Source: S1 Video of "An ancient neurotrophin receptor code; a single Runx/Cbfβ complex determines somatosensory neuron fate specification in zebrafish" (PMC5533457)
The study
The authors use zebrafish larvae, including runx1, runx3 and cbfb mutants, to ask how Runx transcription factors and their cofactor Cbfβ affect the development and function of somatosensory neurons.

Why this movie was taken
It belongs to a tail-deflection test comparing wild-type and runx1 mutant larvae given the chemical irritant AITC, vehicle, or touch. This one is a wild-type larva given vehicle (1% DMSO, no AITC). The larva is embedded in 1.5% agarose in a well of E2 medium, with the agarose around the tail cut away so that the tail can move freely. The solution is applied to the tail as a 50 ms pulse from a Picospritzer and contains phenol red to make it visible. Single panel, ordinary colour video without fluorescent markers, filmed with a camcorder at 60 frames per second; the playback speed of this file is not stated. No clock or scale bar. Age is given as 3 days post fertilization in the methods and figure legend, but 5 days in the results text.

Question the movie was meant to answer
What, if anything, does the tail do when vehicle solution is puffed onto it?

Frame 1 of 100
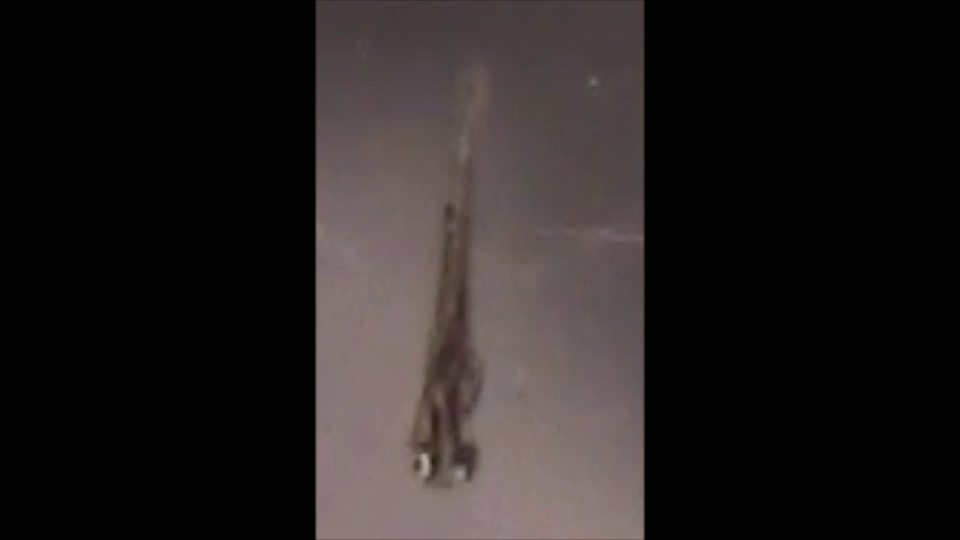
The wild-type larva rests with its trunk and tail in one nearly straight line behind the two darkly pigmented eyes, so its axial muscles show no bend to either side. One frame cannot show whether it is truly still.

Agarose holds the front of the body, and the tail is free to swing. From other work, the tail skin at this age is covered by the branching endings of Rohon-Beard neurons and, increasingly, dorsal root ganglion neurons. Some respond to touch, and others carry TRPA1 channels that AITC opens. Their spikes enter the spinal cord, where interneurons and hindbrain pathways excite motor neurons on one side and inhibit those on the other. The muscle segments then bend the tail, within tens of milliseconds for an escape.

This vehicle puff contains no AITC, so it tests whether fluid force, DMSO or phenol red can drive that circuit by themselves. A brief deflection could be passive pushing by the jet, whereas repeated left-right beats would indicate motor output. A faint tint near the tail tip may be phenol red or just the thin, translucent fin, so I cannot yet say whether the pulse has arrived. The blurred image hides cells, so tail posture is the only readout.

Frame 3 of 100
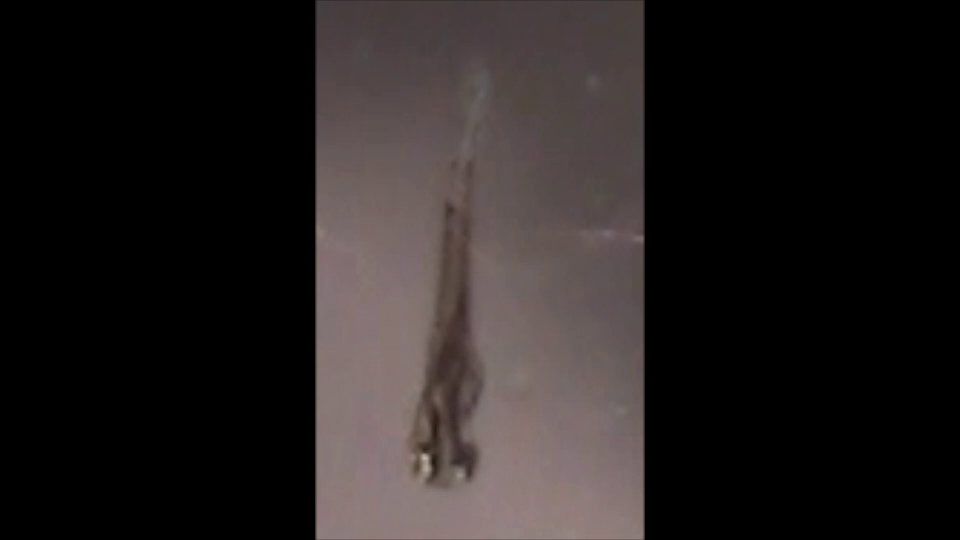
The larva keeps its tail straight and in line with the trunk across these three frames, so its swimming circuit is producing no visible bend. The slight change at the pale tail tip is no larger than the blur and compression flicker, and no curve travels along the muscle segments.

The axial motor neurons are probably silent or only weakly active on both sides. Equal activity on the two sides could also hold the tail straight, but that is less likely in a resting larva. In other work, larvae of this age swim in short bouts separated by long quiet periods, so stillness is a normal baseline.

The faint tint at the tail noted earlier does not spread as a puffed cloud would, which favours the translucent fin over phenol red. No pulse is recognizable yet, so this stillness cannot be read as a failure to respond to vehicle.

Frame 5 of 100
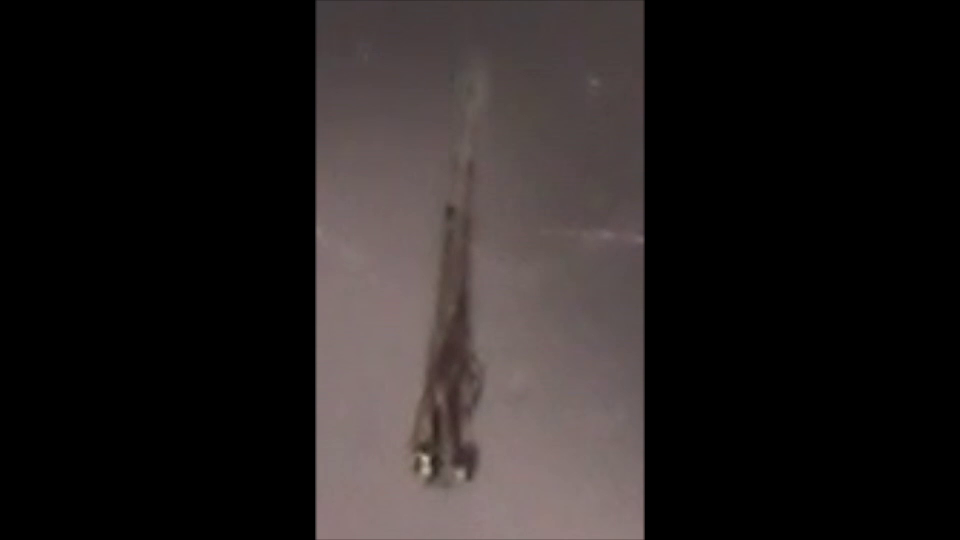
The larva remains at rest: its trunk and tail hold the same straight line, and no bend starts in the muscle segments or travels toward the tail tip. The thin end of the fin looks slightly different, but the head and trunk sharpen at the same moment without moving, so this is an image refresh and not a twitch.

The spinal circuit is therefore still producing no visible swimming output. Still water probably gives the tail's touch-sensitive endings little to report, though skin neurons could fire below the level needed to move the tail, and this view would not show it. No phenol red cloud has reached the tail that I can recognize, and the tail is not being pushed sideways as a jet might do. These frames extend the resting baseline and do not yet test the response to vehicle.

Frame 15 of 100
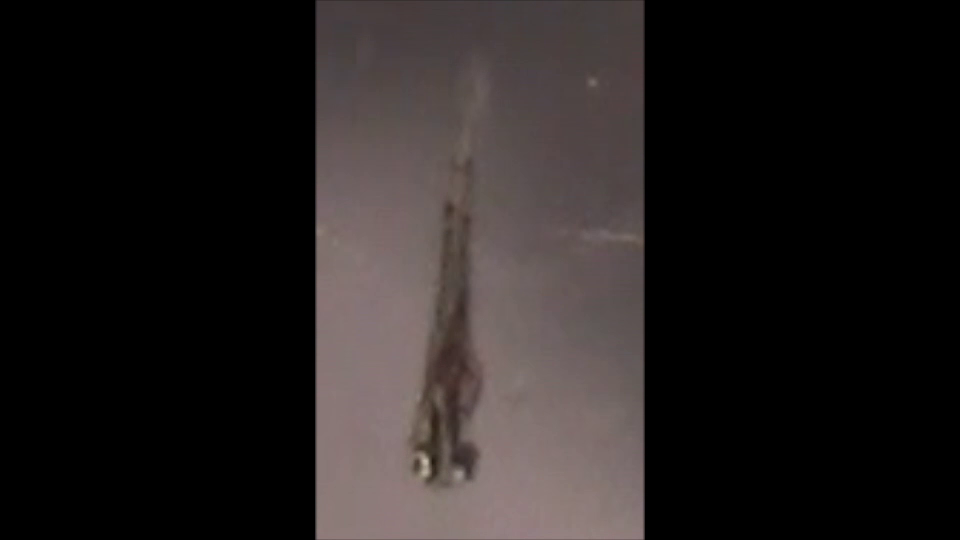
The larva stays at rest: its tail holds the same line behind the trunk through all the intervening frames, with no bend, no left-right beat and no return stroke that would betray a missed one. The swimming circuit has therefore produced no visible output over a longer stretch than before. If each frame here is one camera frame, which the file does not confirm, ten frames span about 170 ms, long enough in other work for a touch-evoked escape to start and complete its first bend.

The spontaneous coiling of embryos has faded by this age, so tail movement now probably depends on sensory drive or occasional self-started swim bouts, and neither is evident. The reddish tone over the anterior trunk shifts from frame to frame without spreading, so it is not good evidence of phenol red. With no recognizable pulse at the tail, this remains baseline and not a tested lack of response.

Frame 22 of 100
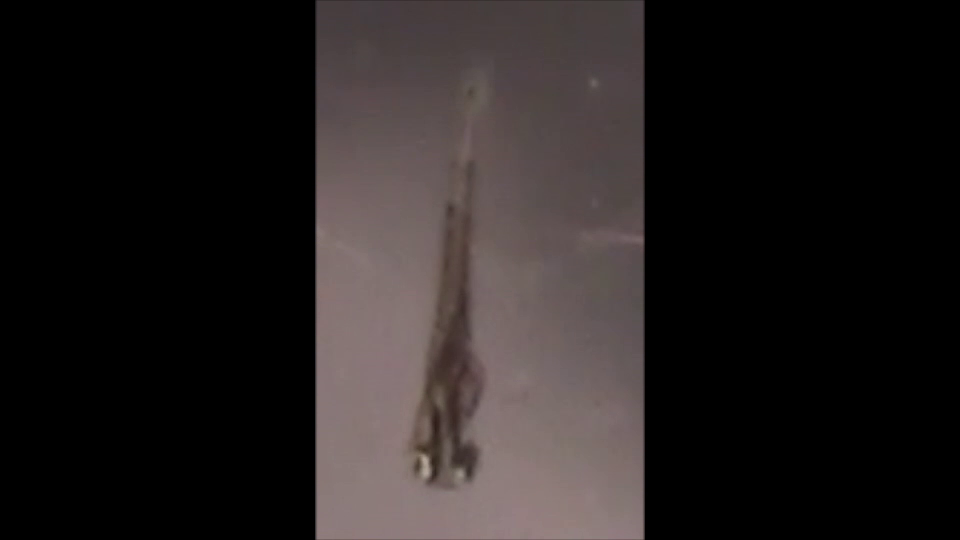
The larva is still at rest, with no visible motor output to the tail. The dark pigment-cell stripes along the muscle segments serve as natural markers of bending: contraction on one side would curve both stripes toward that side, yet they keep the same nearly straight course throughout. The pale fin beyond them also stays in line, so neither a swim beat nor a passive push by fluid is evident.

A small dark spot within the fin is clearer now, but a fainter version appeared and faded earlier in this interval while the tail stayed still. It is probably a pigment cell or image noise and not vehicle reaching the skin. A phenol red puff should spread or drift, and nothing here does so convincingly. The touch and chemical sensory endings therefore have no identifiable stimulus yet, and the quiet remains baseline.

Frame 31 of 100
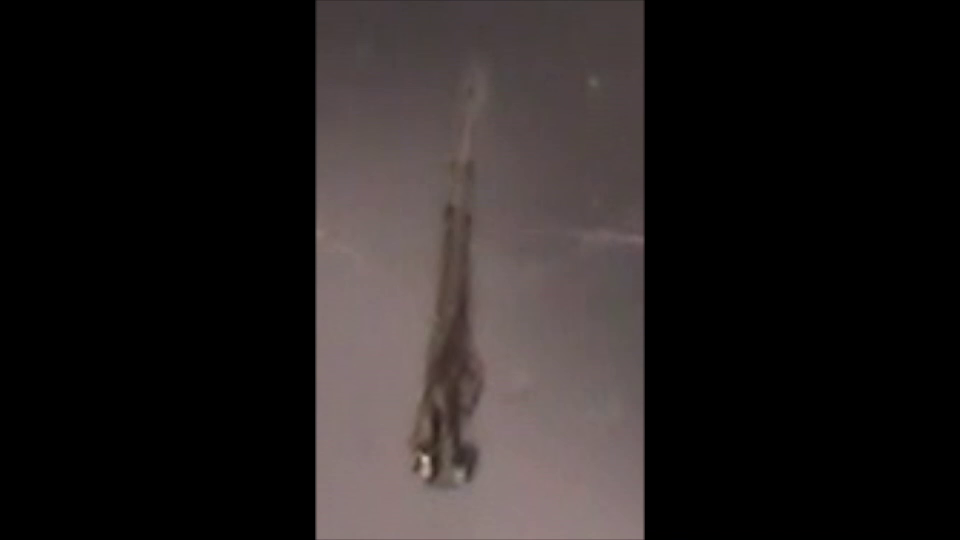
The larva did not visibly move: its tail stays in line with the trunk, and the pigment stripes along the muscle segments keep their course without a bend that starts and recovers. The swimming circuit is still giving no visible output, so the resting baseline now covers nearly a third of the movie.

The head and the rounded outline beside the anterior trunk, perhaps a folded pectoral fin or the yolk region, also hold their positions. The larva therefore shows no sign of straining against the agarose, which argues against a swim attempt hidden by the mount, although weak muscle activity would not show at this resolution.

The dark spot in the tail fin fades and returns in place without drifting, as a poorly resolved pigment cell would, and unlike dye carried by a jet. With no recognizable phenol red at the tail, the skin's sensory endings probably have not yet met the vehicle, and its effect remains untested.

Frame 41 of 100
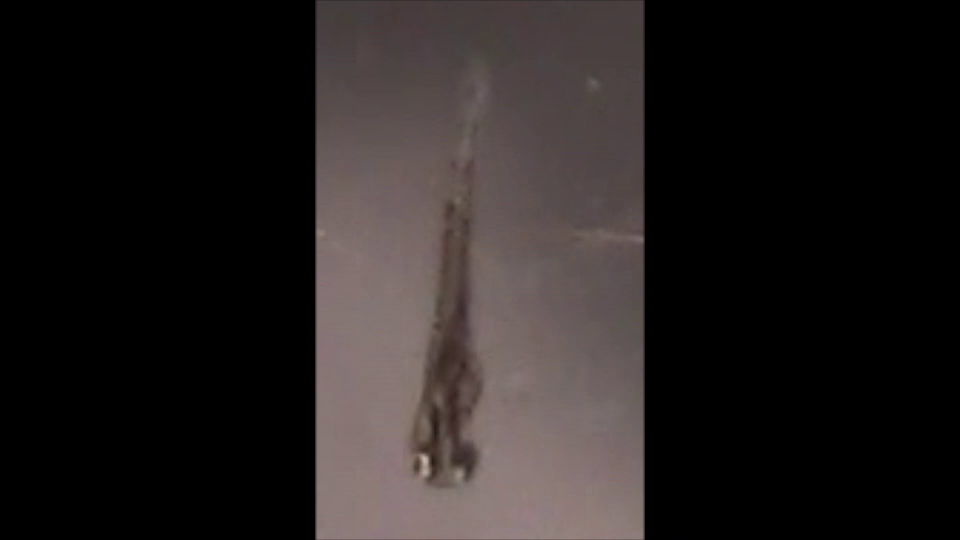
The larva stays at rest, and its swimming circuit still produces no visible output: the muscle segments and the pale fin keep their line behind the trunk, with no bend or recoil at any point in the interval. The pigment along the trunk and tail looks more broken up late in the interval, but the body outline does not shift, so this is an image refresh and not muscle contraction.

The fin spot has lost contrast but remains faintly at the same place within the fin, so it is probably a real part of the tail, either a pigment cell or a darker gap in the translucent fin, and not drifting dye. Its steady position is further evidence that the tail tip is not moving.

A 50 ms puff would last only about three camera frames at 60 per second, but its phenol red should linger in the water for longer. No such cloud surrounds the tail, so the skin's sensory endings have probably still not met the vehicle. The quiet remains baseline, although a very dilute puff could escape this blurred view.

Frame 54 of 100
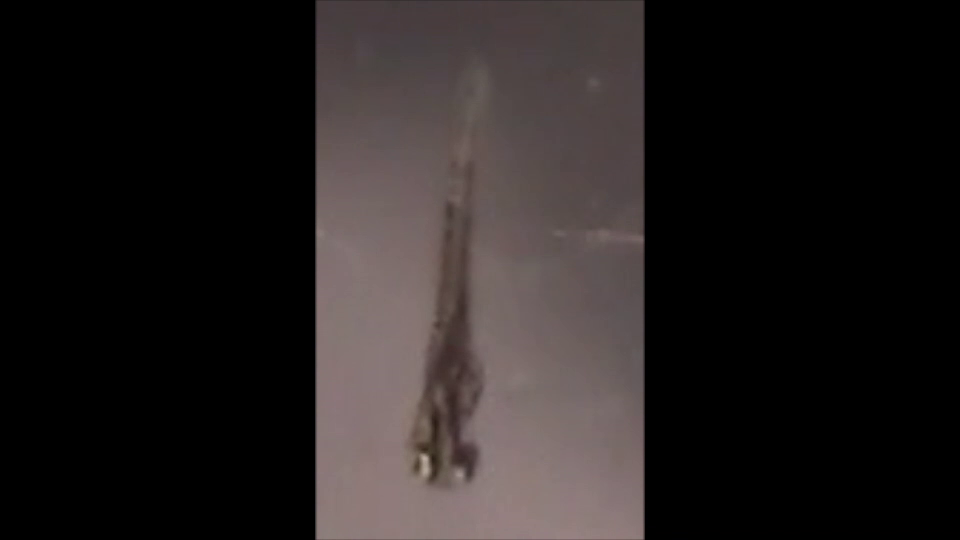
The larva stays at rest past the movie's midpoint, with no visible motor output from its spinal cord. The muscle segments, pigment stripes and pale fin hold one line throughout, with no bend, beat or recoil. The darker, redder tone over the anterior trunk comes and goes in place, so it is probably an image refresh and not dye or a change in blood flow.

The faint bright lines on either side of the trunk lie at about the same level and may be the cut edge of the agarose. If so, everything tailward of them is free, and a contraction there would swing the tail instead of being held back by the gel. The longer line, on the side of the rounded outline, points toward the tail and could instead be the puffer pipette, because in companion movies of this assay the pipette enters from that side at about this level. A jet from there would push the tail toward the opposite side.

No phenol red cloud is recognizable around the fin, so the vehicle has probably not yet been delivered.

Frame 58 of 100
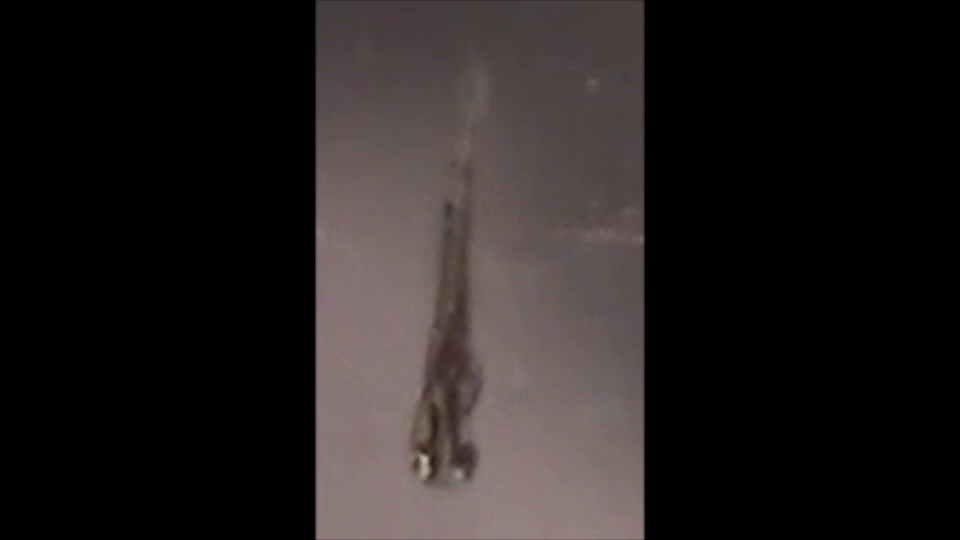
The larva stays at rest, and its spinal circuit sends no visible swimming command to the tail: the muscle segments and fin hold their line in every frame of this short interval. The head and trunk pigment looks sharper at the end, but the presumed agarose edge changes texture at the same moment, so this is an image refresh and not muscle contraction or a shift in the eyes.

No phenol red cloud or sideways push is recognizable at the tail, so the vehicle's effect still cannot be judged. When a puff does arrive, the skin's touch endings may not be its only detectors. In other work, hair cells of the posterior lateral line, which runs along the trunk and tail, sense water flow at this age. A response to vehicle could therefore come from flow sensing as well as touch, without any TRPA1 activation.

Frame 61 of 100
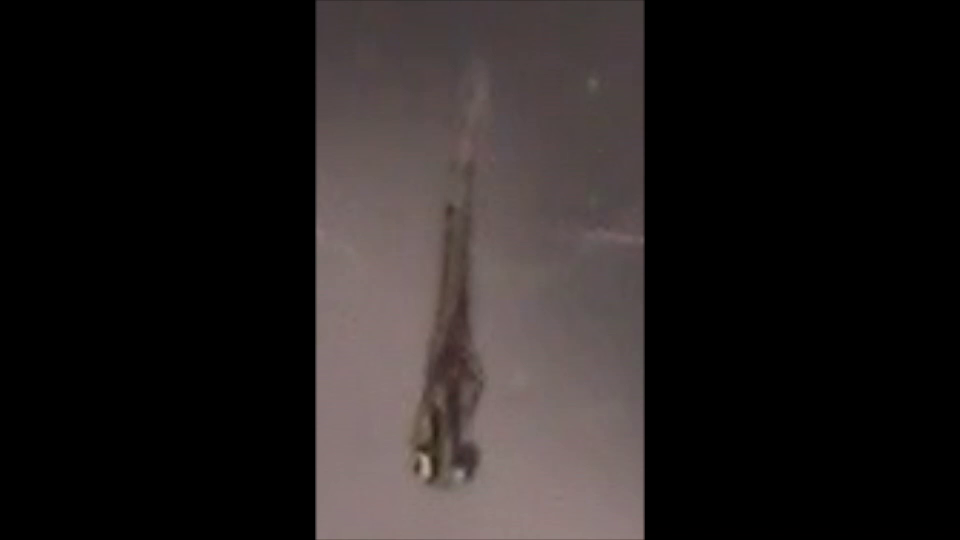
The larva stays at rest: its muscle segments and pigment stripes keep the same line, so the spinal circuit still shows no visible output to the tail. The rounded outline beside the anterior trunk looks crisper and slightly more angular in the last frame, but the eyes and trunk sharpen with it and nothing shifts, so a pectoral fin stroke is unlikely.

The thin tail fin looks slightly pinker at its base in the last frame, but the same tint was present there a few frames earlier and had faded in place, so it is probably a fluctuation of the image and not phenol red. The dark spot in the fin is faint but has not moved, again as a pigment cell or a gap in the fin would behave. No sideways push, active bend or spreading cloud marks the arrival of vehicle, so the skin's sensory endings still have no identifiable stimulus.

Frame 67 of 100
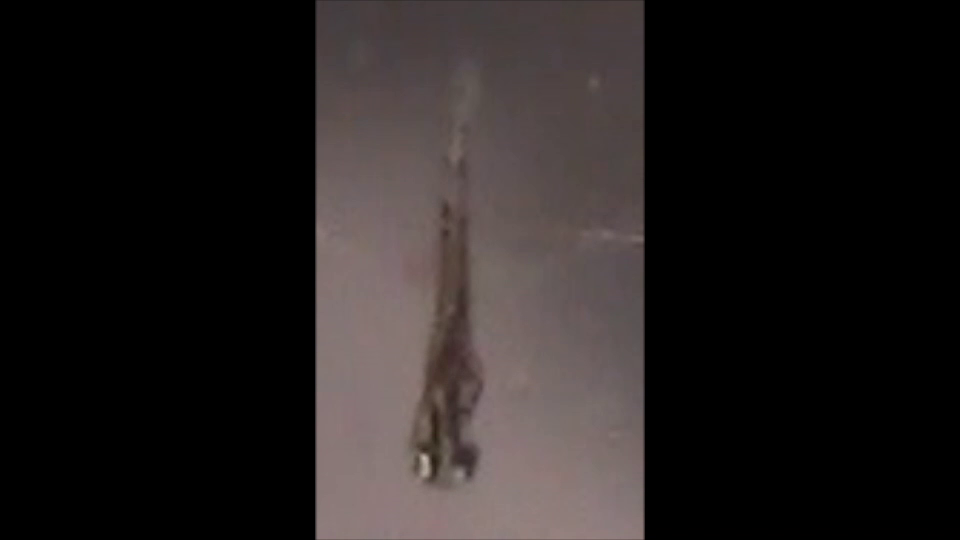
The larva's tail has made its first small deflection, so the resting baseline probably ends here. Through most of the interval the muscle segments hold their line. Then, over the last two frames, the rear ends of the pigment stripes and the pale fin shift together toward the side opposite the rounded outline beside the anterior trunk. The eyes and the presumed agarose edge stay put, so the free tail moved, not the camera.

The shift is shallow and tilts the tail almost as one piece, with no sharp curve or return beat. A jet pushing the tail passively would do this, but a weak contraction on the side it moves toward, or the start of an active bend, would look similar. A quick alternating beat would favour motor output, while a slow drift back would favour fluid force.

The pink tint at the fin base vanished at once, so it was probably not phenol red. A new faint pink patch beside the trunk, on the side the tail moved toward, may be dye, but one frame cannot confirm it.

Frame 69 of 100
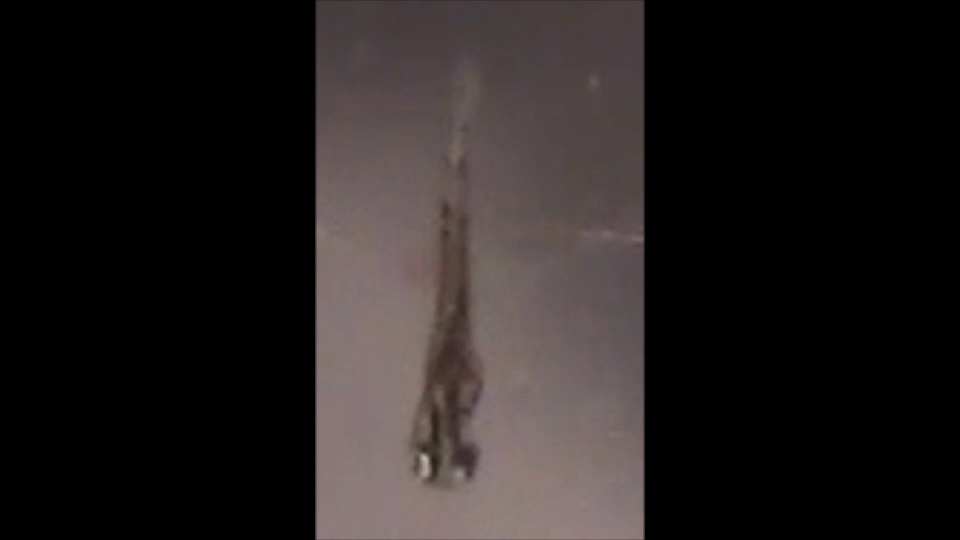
The larva's tail is still shown displaced, but these frames cannot tell whether it held that position. The picture is almost an exact repeat of the one before, and in a companion movie the file pauses in the same way even in the middle of a large bend. The apparent hold is therefore no evidence for a sustained contraction or against a swim beat.

The shape of the deflection is more useful. Displacement is nil in the gel-held trunk and grows steadily toward the fin, where it reaches about 2-3% of body length, so the free tail has tilted by only a few degrees about the presumed agarose edge. A pushed tail would do this, and so could a weak one-sided contraction. Direction alone does not decide, because in other work stimulating many Rohon-Beard neurons on one side makes larvae turn away from that side (PMC4904276), the same way a jet would push.

The faint pink patch beside the trunk lies on the side the tail moved toward. If it is phenol red, fluid probably crossed the tail from the opposite side and carried dye past it. Contact between vehicle and the tail skin's sensory endings is still unproven.

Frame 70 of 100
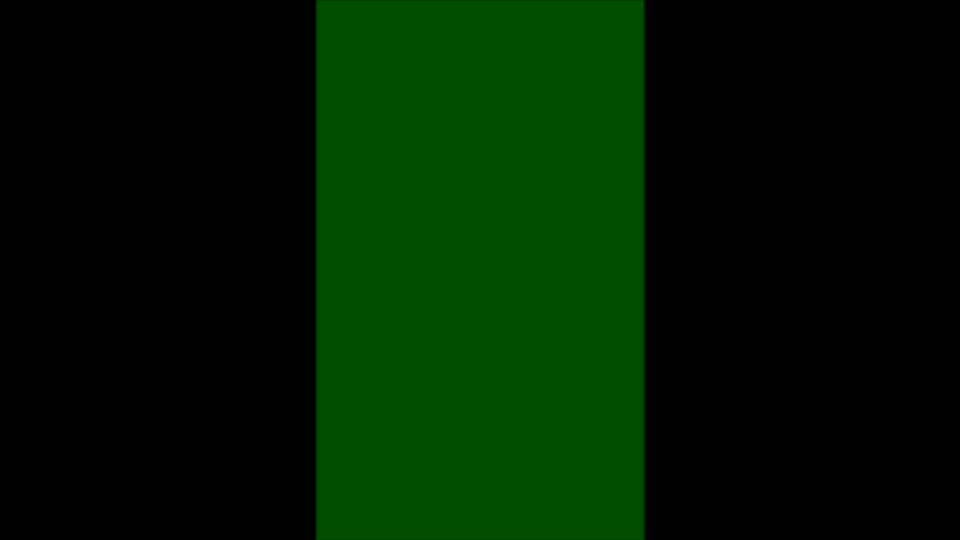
The larva cannot be followed here: the whole picture is replaced by a uniform blank field, so neither its muscle activity nor its tail posture is known at this moment. This is probably a decoding fault and not phenol red, because a puff at the tail would not hide the eyes, trunk and surrounding agarose evenly and all at once, and companion movies contain the same blank field with no stimulus that would explain it.

The last new view of the tail was the small deflection, whose cause remains open between passive fluid force and weak one-sided contraction. Because the pictures just before the blank were repeats, the larva has been unobserved for about three frames, or 50 ms if each is one camera frame. In other work, larval swimming often beats at tens of cycles per second, so a whole quick stroke could be hidden. When the larva reappears, a changed tail position would not by itself show whether the tail swung actively or drifted back.

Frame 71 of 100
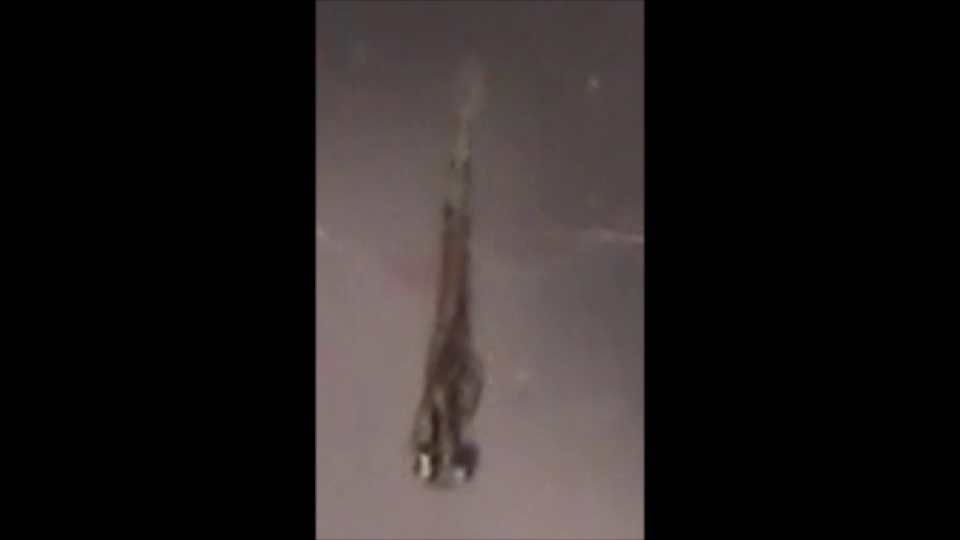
The larva comes back into view with its tail already about halfway back toward its resting line. The fin tip keeps roughly half of the earlier deflection and the rear ends of the muscle segments somewhat less, with no sharp bend and no overshoot to the other side. The return took place out of view, during at most four frame intervals, so a quick beat in that time cannot be excluded. A tail released by a short jet and drawn back by its own stiffness would pass through just this posture, and so would a weak one-sided contraction that is relaxing. The eyes and presumed agarose edge return intact, which fits a decoding fault rather than anything happening in the well.

The pink patch beside the trunk survives the redrawn picture and now covers more area, so it is probably phenol red and not a tint merely carried over by compression. The flank next to it has begun to look tinted as well. Some vehicle has therefore probably reached the skin near the base of the free tail, though not visibly the fin.

